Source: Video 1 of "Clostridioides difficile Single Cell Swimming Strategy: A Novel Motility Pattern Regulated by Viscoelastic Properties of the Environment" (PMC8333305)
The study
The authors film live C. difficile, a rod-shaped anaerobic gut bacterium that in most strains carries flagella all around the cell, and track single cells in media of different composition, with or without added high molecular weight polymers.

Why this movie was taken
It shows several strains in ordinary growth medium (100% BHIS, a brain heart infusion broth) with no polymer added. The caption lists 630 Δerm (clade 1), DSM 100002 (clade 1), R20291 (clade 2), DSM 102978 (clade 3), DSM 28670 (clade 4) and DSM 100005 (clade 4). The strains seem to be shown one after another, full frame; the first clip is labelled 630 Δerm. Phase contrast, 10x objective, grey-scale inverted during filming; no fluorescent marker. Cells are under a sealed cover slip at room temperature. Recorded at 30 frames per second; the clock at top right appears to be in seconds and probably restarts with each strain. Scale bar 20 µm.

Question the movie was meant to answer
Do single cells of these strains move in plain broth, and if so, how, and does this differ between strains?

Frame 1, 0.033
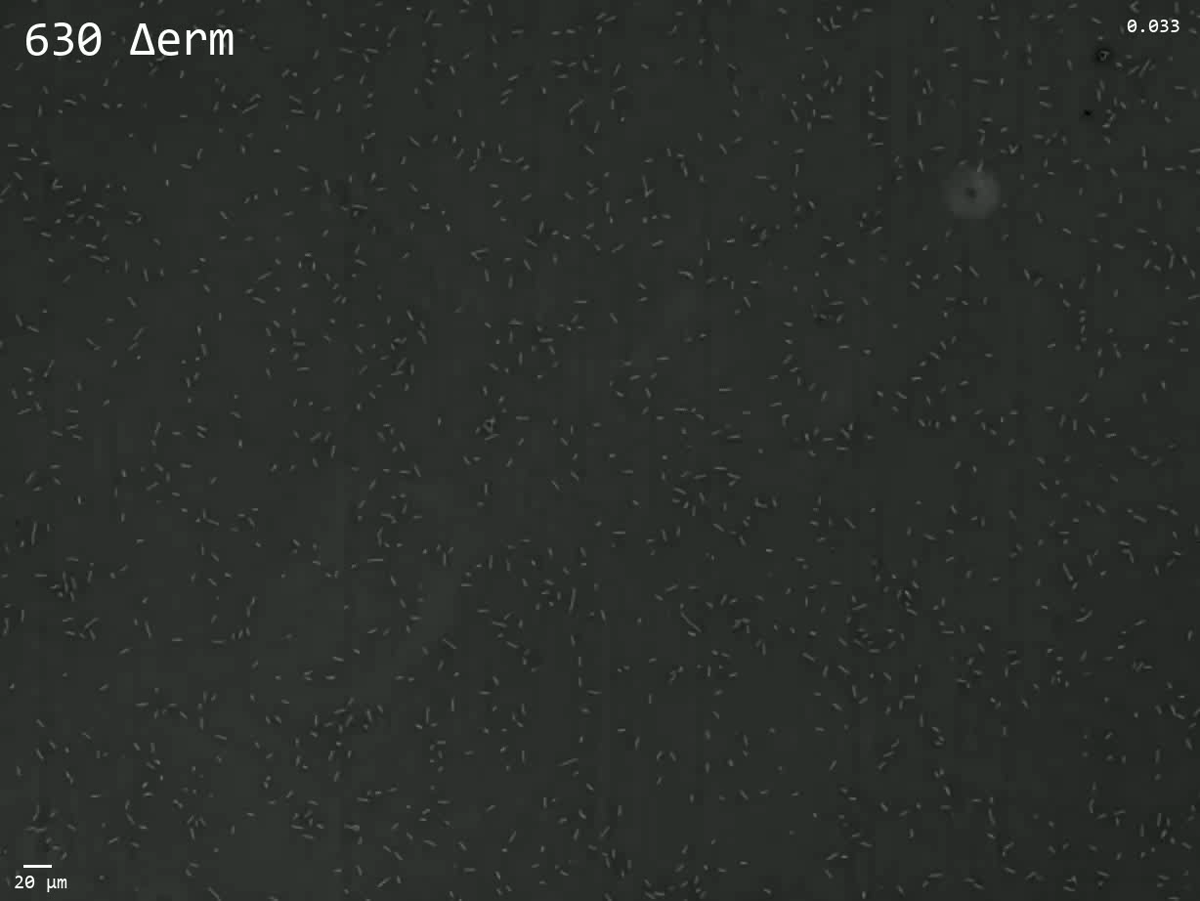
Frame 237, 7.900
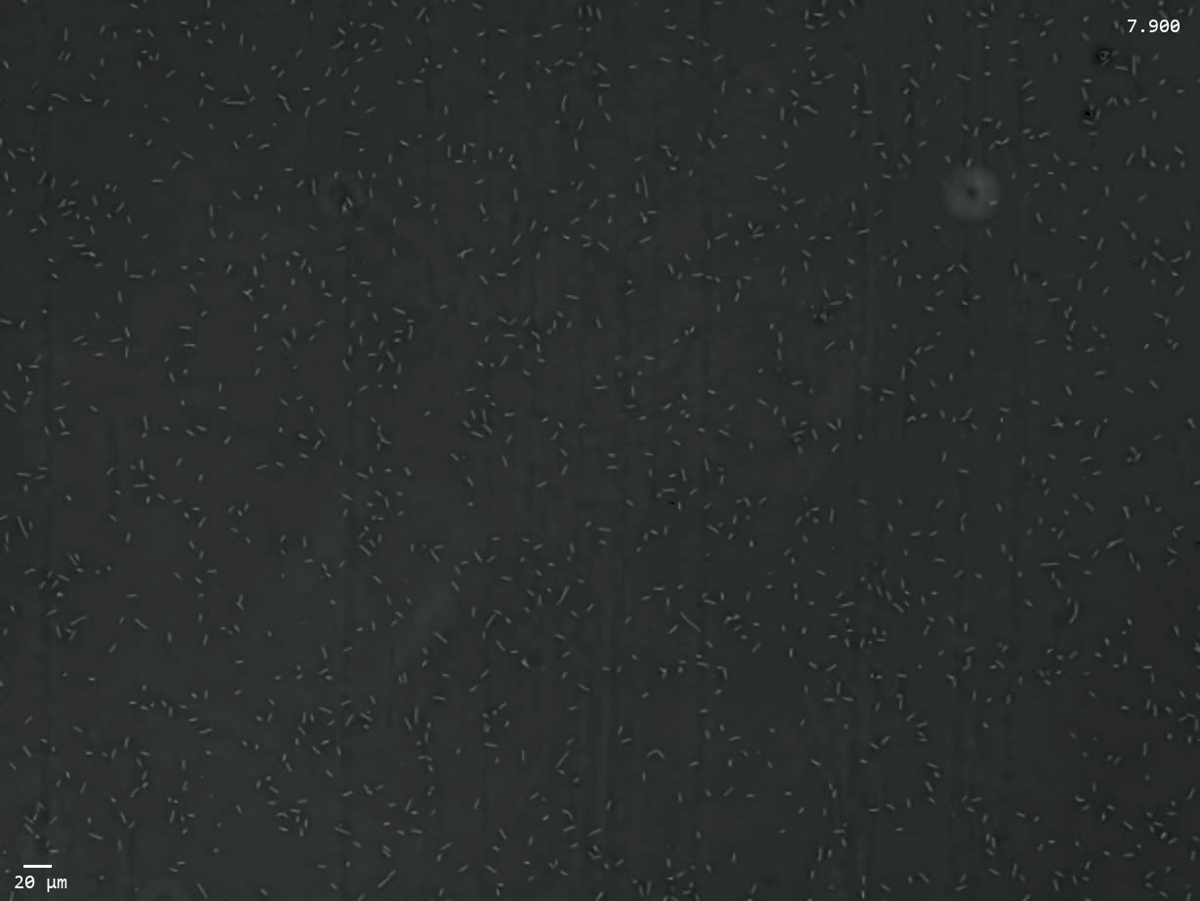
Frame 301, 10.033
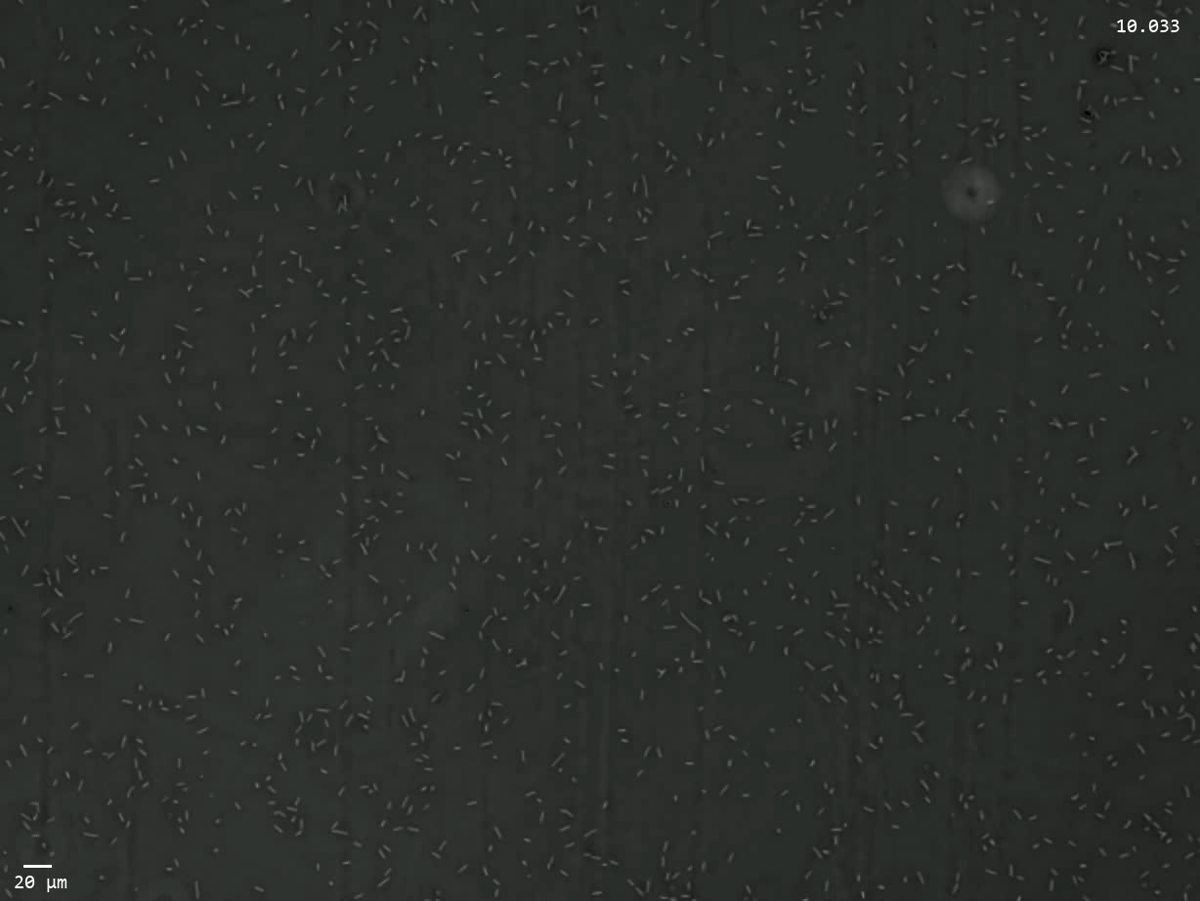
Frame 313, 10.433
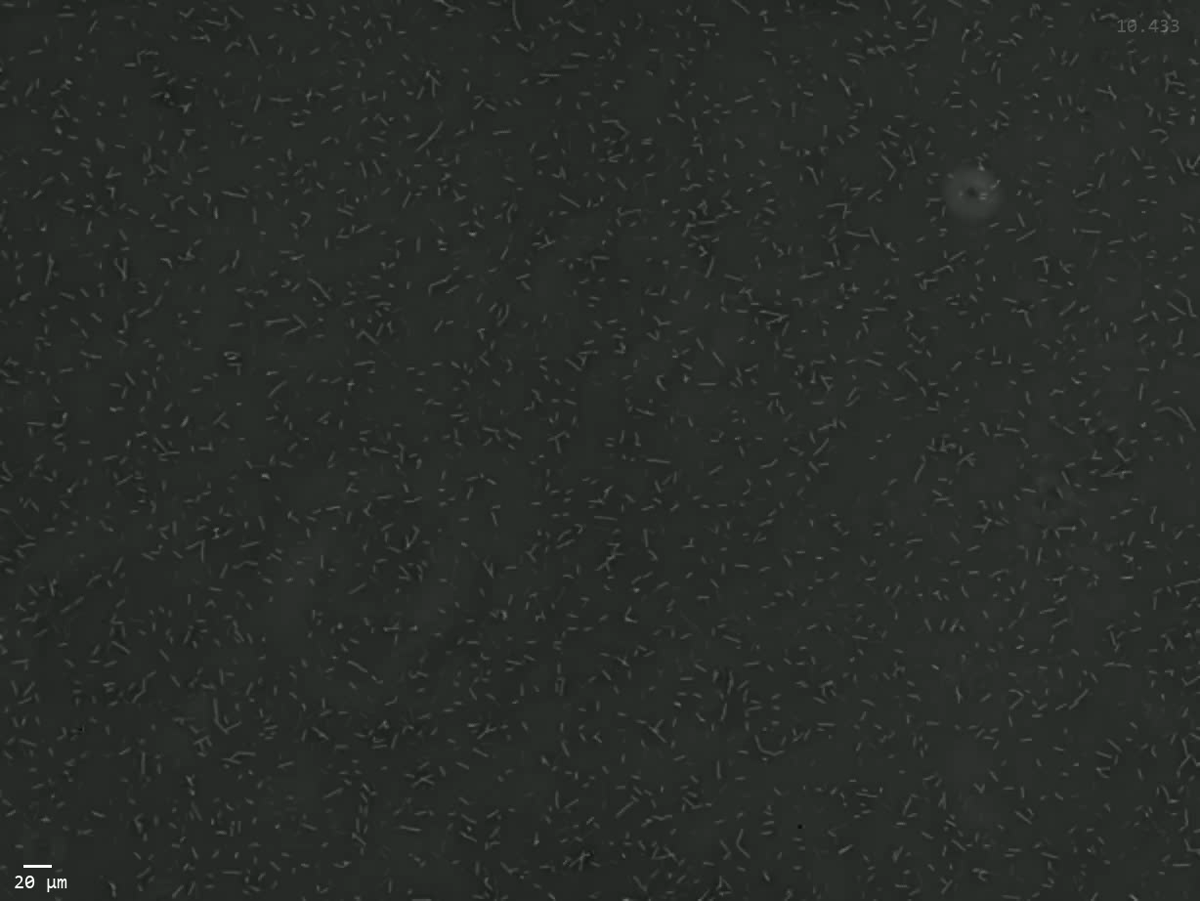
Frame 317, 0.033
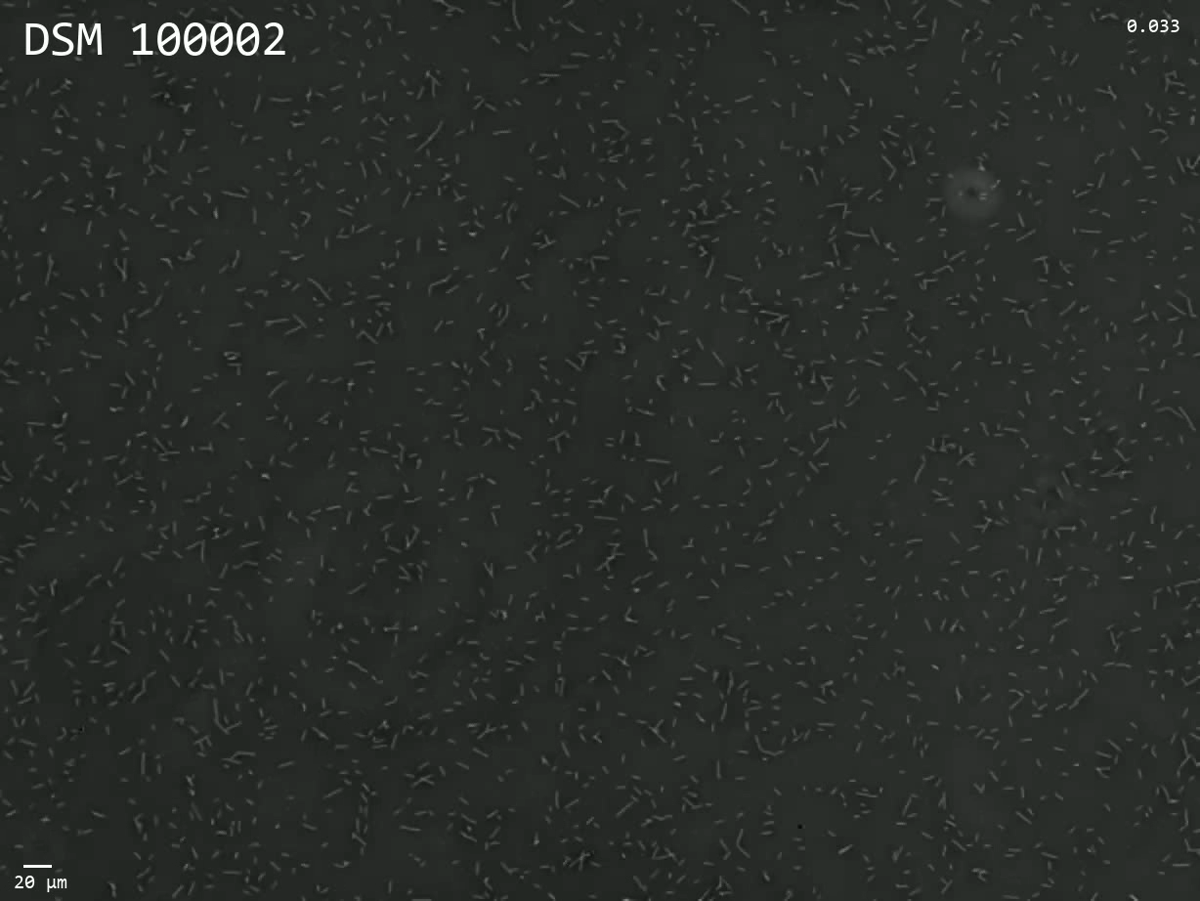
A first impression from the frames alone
How often rods spin in plain broth seems to rank the strains as swimming in polymer does. My track-based notes put the share of loose rods exceeding half a revolution highest in R20291 and DSM 102978 (about a quarter or more in 8 s), then DSM 100005 (about one in six), then DSM 100002 (about one in eleven) and DSM 28670 (about one in eleven in under 5 s). The summary gives the same order for cells that move in the companion movies with 2% PVP: R20291, DSM 102978, DSM 100005, then DSM 28670 and DSM 100002. Spinning on the spot may therefore mark cells that already have running flagella and would swim once the fluid gives grip. 630 Δerm does not fit (about one in fourteen spin), but its comparison used 3.6% PVP. Windows, cell lengths and loose fractions differ, and six strains make a weak correlation.

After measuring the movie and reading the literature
Spinning in broth does not predict polymer swimming
Some C. difficile cells that are not stuck to the glass really do turn in place in plain broth, but on these slides how often they do it gives no reliable ranking of the strains by how well they swim once polymer is added.

The tests that would settle this claim cannot be run on these films: no cell is followed from broth into polymer, each strain has one slide per condition, and there is no motor mutant. What can be checked is whether rods spin, and whether the spin order matches the swim order.

They do spin. Over equal 7.9 s windows 415 of 1,253 loose rods swept more than half a turn, from 15% in 630 Δerm to 64% in DSM 102978. None of 2,371 stuck rods swept even a quarter turn, and heat should give at most about 2%. Spinners mostly keep their direction, 61-87% across strains. The typical loose rod is closer to diffusive, so this is a subset.

The order does not hold with my measures. Only DSM 102978 stands out among the five strains of Movie 8; the other four sit at 43-49% (p=0.87). Swimming in 2% PVP falls R20291, DSM 100005, DSM 102978, DSM 100002, DSM 28670, two adjacent pairs away from the reader's list. Correlation runs from -0.5 to 0.7 with the definition used, and the bootstrap interval spans -0.6 to 0.7. In the reader's favour, nearly all of these values are weakly positive, and the reader's own spin order against my swimming gives 0.87, p=0.054. With five strains this cannot be called disproved, only not established.

630 Δerm weakens it further. At 1.6% PVP, close to the 2% used for other strains, 34-67% of its rod-time is swimming, although it has the fewest spinners per loose rod in broth. Its three replicates at 0.4% PVP have 30%, 28% and 8% spinners, but the low day is not the poorest swimmer at 1.6%. This test is imperfect: the medium is diluted, the excerpts are short, and in the paper's table that same replicate is lowest at 0.4% and 3.6% PVP. What it shows is that one strain varies from day to day about as much as strains differ here.

The simplest account is that spinning is the turning part of the jitter motility that the paper reports for all six strains. How many cells show it on a slide probably depends on culture state and on sticking to glass: loose fraction runs from 10 to 89%. Flagella as the cause is inferred, helped by the paper's immobile aflagellate strain. The paper does not measure spinning or relate it to swimming; only the rotation count is added here.

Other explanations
1. Spinners are pre-activated cells that swim once polymer gives grip (reader's view). For: R20291 leads both lists; reader's order gives rho 0.87; replicate 3 is lowest in the paper's table at 0.4% and 3.6%. Against: my measures give no stable rank relation; 28670 and 100002 spin as much as R20291 per loose rod but swim at 2-6%. As a strain rule about 12%; at single-cell level untested.

2. Thermal rotation of unattached rods. For: median MSAD is near-diffusive in several strains. Against: at most 2.2% predicted; persistence; survives in a 5-7 µm band. About 5% for the half-turn spinners.

3. Attachment to glass sets both counts. For: loose fraction of 2 s fragments 0.10-0.89 in broth; most 28670 rods immobile in PVP. Against: loose fraction has rho 0.1 with swimming. A strong confounder, not a full account.

4. Flow or shear. 630 drifts about 1.1 µm/s, so some of its slow turns may be shear. Median end displacement is 0.13 µm or less in four other strains and about 1 µm in R20291.

5. Tracking error. 0 of 2,371 stuck rods above 90 deg argues against it for the bulk; not excluded for some crowded R20291 tracks or rods whose outline merges with a neighbour.

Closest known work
PMC8333305 (opened): nearest known, same movies. Same: cells active in broth without net travel, and swimming in PVP, in all six strains. Differs: rotation not measured, strains not ranked. Left as new: only a count of rotation in loose rods, a detail of jitter motility; the ranking is not established.
PMC10098170 (opened as passages): 630 only, nutrients power swimming in 3.6% PVP; no spin-swim link.
PMC10673263 (abstract opening only): H. pylori flagella rotate while cells cannot swim in gelled mucin; other species, opposite effect of the material.
PMC5386303, PMC6837544 (abstract openings only): phase-variable flagella and motility in C. difficile, a possible reason for culture-to-culture differences.
PMC2768977 (abstract opening only): motility differences between 027 strains and 630.

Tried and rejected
- Length matching (5-7 µm), aspect-ratio limits, three looseness thresholds, net versus range, all versus loose rods, 2 s fragments against long-track bias: no stable ordering (its last line was cut off, the fragment correlations are in a check: 0.3 all rods, 0.1 loose).
- Reader's looseness rule is unknown, so my higher percentages may reflect definition rather than error.
- Spin handedness is biased in some clips (60 to 30 in R20291, 36 to 15 in 102978, 25 to 9 in 100005, reversed 14 to 28 in 100002; about even in 28670 and 630). Not pursued: one slide each, near or far glass surface unknown.
- First segmentation run stopped after three clips, redone; the 630 handedness test in a check did not print.

